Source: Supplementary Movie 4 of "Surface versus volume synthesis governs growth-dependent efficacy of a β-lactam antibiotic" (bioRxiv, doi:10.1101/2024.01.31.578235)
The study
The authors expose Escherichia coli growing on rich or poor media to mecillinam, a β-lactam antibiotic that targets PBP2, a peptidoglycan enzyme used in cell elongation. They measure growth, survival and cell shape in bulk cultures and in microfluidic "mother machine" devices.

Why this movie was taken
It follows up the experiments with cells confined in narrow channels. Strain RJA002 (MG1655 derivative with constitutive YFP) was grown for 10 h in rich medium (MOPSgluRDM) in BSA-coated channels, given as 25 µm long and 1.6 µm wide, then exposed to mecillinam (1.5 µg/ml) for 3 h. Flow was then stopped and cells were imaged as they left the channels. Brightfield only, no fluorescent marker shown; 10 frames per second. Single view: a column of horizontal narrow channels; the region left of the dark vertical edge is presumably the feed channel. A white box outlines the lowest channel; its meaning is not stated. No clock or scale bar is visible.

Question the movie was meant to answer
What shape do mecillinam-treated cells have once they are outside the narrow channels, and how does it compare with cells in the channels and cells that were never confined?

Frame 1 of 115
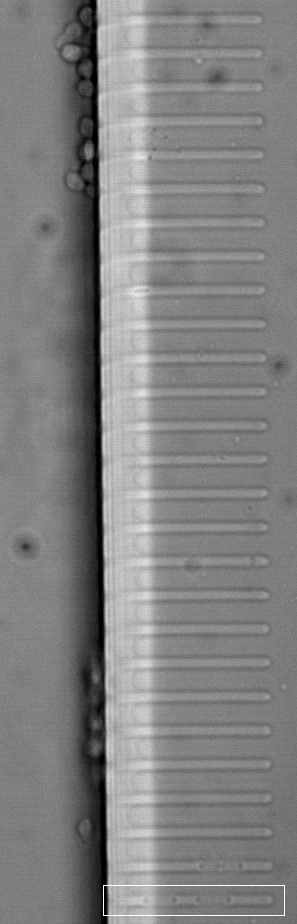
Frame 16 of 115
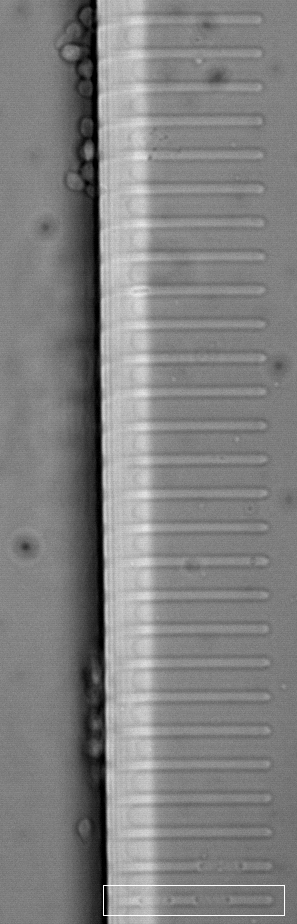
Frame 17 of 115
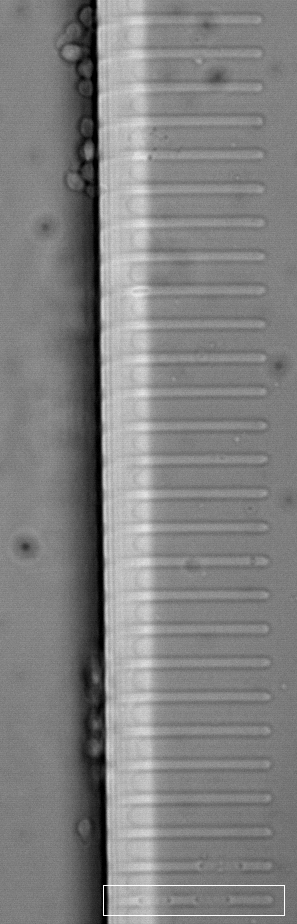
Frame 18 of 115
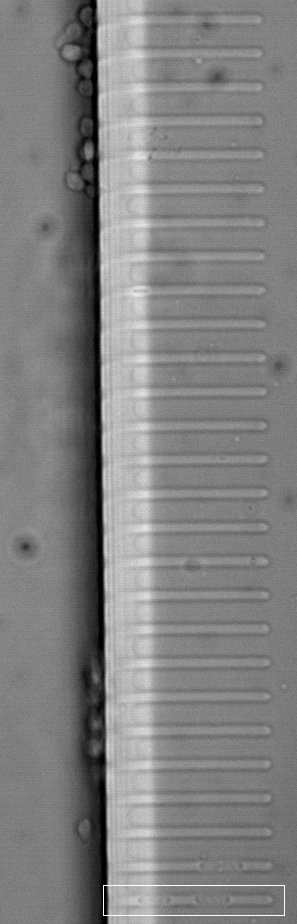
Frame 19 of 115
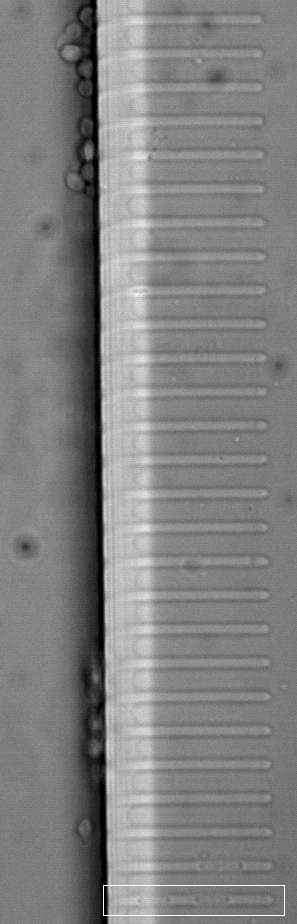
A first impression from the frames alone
The cell may be narrower and looser than its channel, so its rod form may not be a cast of the walls. Seen: the outer cell slides at about 0.5-1 µm/s. The medium-filled gap behind it widens while the deeper cell barely follows. End-on it appears as a compact round spot about 1.4-1.5 µm across, against a quoted channel width of 1.6 µm. Inference: medium must leak past a cell leaving a blind channel, so the cell does not seal it. A cell kept narrow only by wall pressure would be expected to press against the walls and resist sliding. Width could instead be held by residual rod-building activity, slower growth or a weaker drug effect in the channel. Alternatives: leakage through channel corners or above the cell, slippery BSA-coated walls, or optical underestimation of width.

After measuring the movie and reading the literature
Drug-treated bacteria slide out, yet nearly fill channels
One drug-treated bacterium was seen sliding out of a dead-end channel while liquid leaked in behind it, but companion data suggest such cells widen until the walls stop them, and a snug round rod in a square, slippery channel can still leak and slide.

A mecillinam-treated E. coli that leaves its channel as a rod may have been cast by the walls, or may have held its own width. The first reader argued for the second, because the cell slides easily and looks narrower than 1.6 µm. No cross-section, channel-width series or pre-stop frames exist, so wall contact cannot be tested directly.

The sliding is real in both cells of the boxed channel. The outer one accelerates from about 0.4 to over 1 µm/s and exits near frame 63; the deeper one creeps at about 0.1 µm/s. The gaps behind both grow, so liquid passes both. The neighbouring channel's cell stays still.

The narrowness is not shown. The one freed cell reads about 1.1-1.3 µm above its dark rim. Twelve medium-only channel stretches of nominal 1.6 µm read 1.05-1.18 µm by the same rule. This may also explain why Fig. 5d puts confined cells near 1.1 µm while Fig. 5b shows about 1.5 µm; that link is inference.

Three lines favour walls. In Supplementary Movie 1, fluorescent width climbs about 38% and stops. In three post-drug snapshots the widest point of every cell (19/19, 16/16, 15/15) lies within 7.2-7.9 px, against 5.05-6.8 px in 54 of 54 pre-drug cell readings. Cells with side baths keep swelling and lyse (Fig. 5c). In Movie 4 the channel's optical contrast drops at 3 of 3 cells, which in a crude linear model means at least 1.4 µm for the deeper cell.

Some measurements go the other way. Blur-corrected plateau width is about 1.3-1.45 µm rather than 1.6. One spot on the neighbouring cell keeps 54% of the contrast and allows 1.2 µm. A plateau alone could be physiological.

Sliding does not contradict contact. Ceiling-width cells in Movie 1 shift about as often as narrower ones, though growth and flow contribute. A round rod touching all four walls leaves a fifth of a square duct open at its corners, and the walls are BSA-coated. Untreated E. coli wider than their channels still moved out (PMC5938360), and A22-treated cells take on channel widths (PMC7576201).

I put wall-limited, near-complete filling at about 78% and a self-limited loose cell at about 12%. An active stop just short of the walls remains possible (about 8%). What drives the cells out is untested. Little is left as new beyond the sliding measurement and the ruler check.

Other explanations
(a) Loose cell whose width is self-limited (residual rod-building, weaker drug effect): about 12%. For: it slides and leaks; corrected width 1.3-1.45 µm; one 54% contrast spot; Fig. 5d's 1.08 µm. Against: 38% widening inside the channel; all cells in one narrow band; free swelling in side baths; low residual contrast. Fig. 5d's 1.08 µm conflicts with Fig. 5b's ~1.5 µm at the same drug time, and is close to what brightfield reads for an empty 1.6 µm channel.

(b) Cell was cast by the walls but loosened when flow stopped (pressure or osmotic change): about 8%. For: outward motion after the stop. Against: deeper cell's length is stable (29.6 px, SD 0.4). Not testable without earlier frames.

(c) Drift or tracking artefact: about 2%. Channel ends and the neighbouring cell stay still.

The driver of the motion (residual flow, pressure relaxation, swimming) is untested.

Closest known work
Nearest, opened: PMC5938360 (keyword passages). Untreated E. coli in 0.6-0.7 µm PDMS channels were wider than the channel and deformed its walls, yet moved out of all 0.6 µm and most 0.7 µm channels. In 0.9-1.0 µm channels cells were narrower than the channel and unsqueezed, yet width still followed channel width. Same: easy exit does not prove looseness, and a rod need not touch the walls. Different: no drug.

PMC7576201 (opened): A22-treated E. coli in 0.8-2.8 µm wide channels adapt to the channel border and have width limited by it, the width series the first reader asked for. Different: A22/MreB, agarose-PDMS sandwich, no release.

PMC12528386 (opened at passages): membrane compression widens cells and activates Rcs; no gap test. PMC4471898 (abstract only): compressed cells flatten and recover over generations.

Left as new: only the measured 10 fps sliding and leakage of one mecillinam-treated cell and its neighbour, and the ruler check on Fig. 5d.

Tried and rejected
Mid-cell widths alone: 41 of 247 post-drug readings were below 6.5 px, seemingly against a ceiling; these objects are longer (38 vs 26 px) and the widest-point measure puts all cells in the band in the three snapshots tested, so they are likely septa. Length change on exit as elastic recoil: about 4.0 µm dark-to-dark inside, 3.6-4.9 outside; contrasts differ, no conclusion. Side-bath segmentation: merged cells and unknown scale, used by eye only. Movie 3 widths: saturated. Fewer inward shifts after drug (about 3% to under 1%): fits tighter cells, but counts came from rounded fractions and cell matching is crude, so not relied on. Apparent shortening of the outer cell near the mouth: bright band, unreliable tracking. Search for more cells in Movie 4: only the boxed and neighbouring channels held clear cell-length stretches.

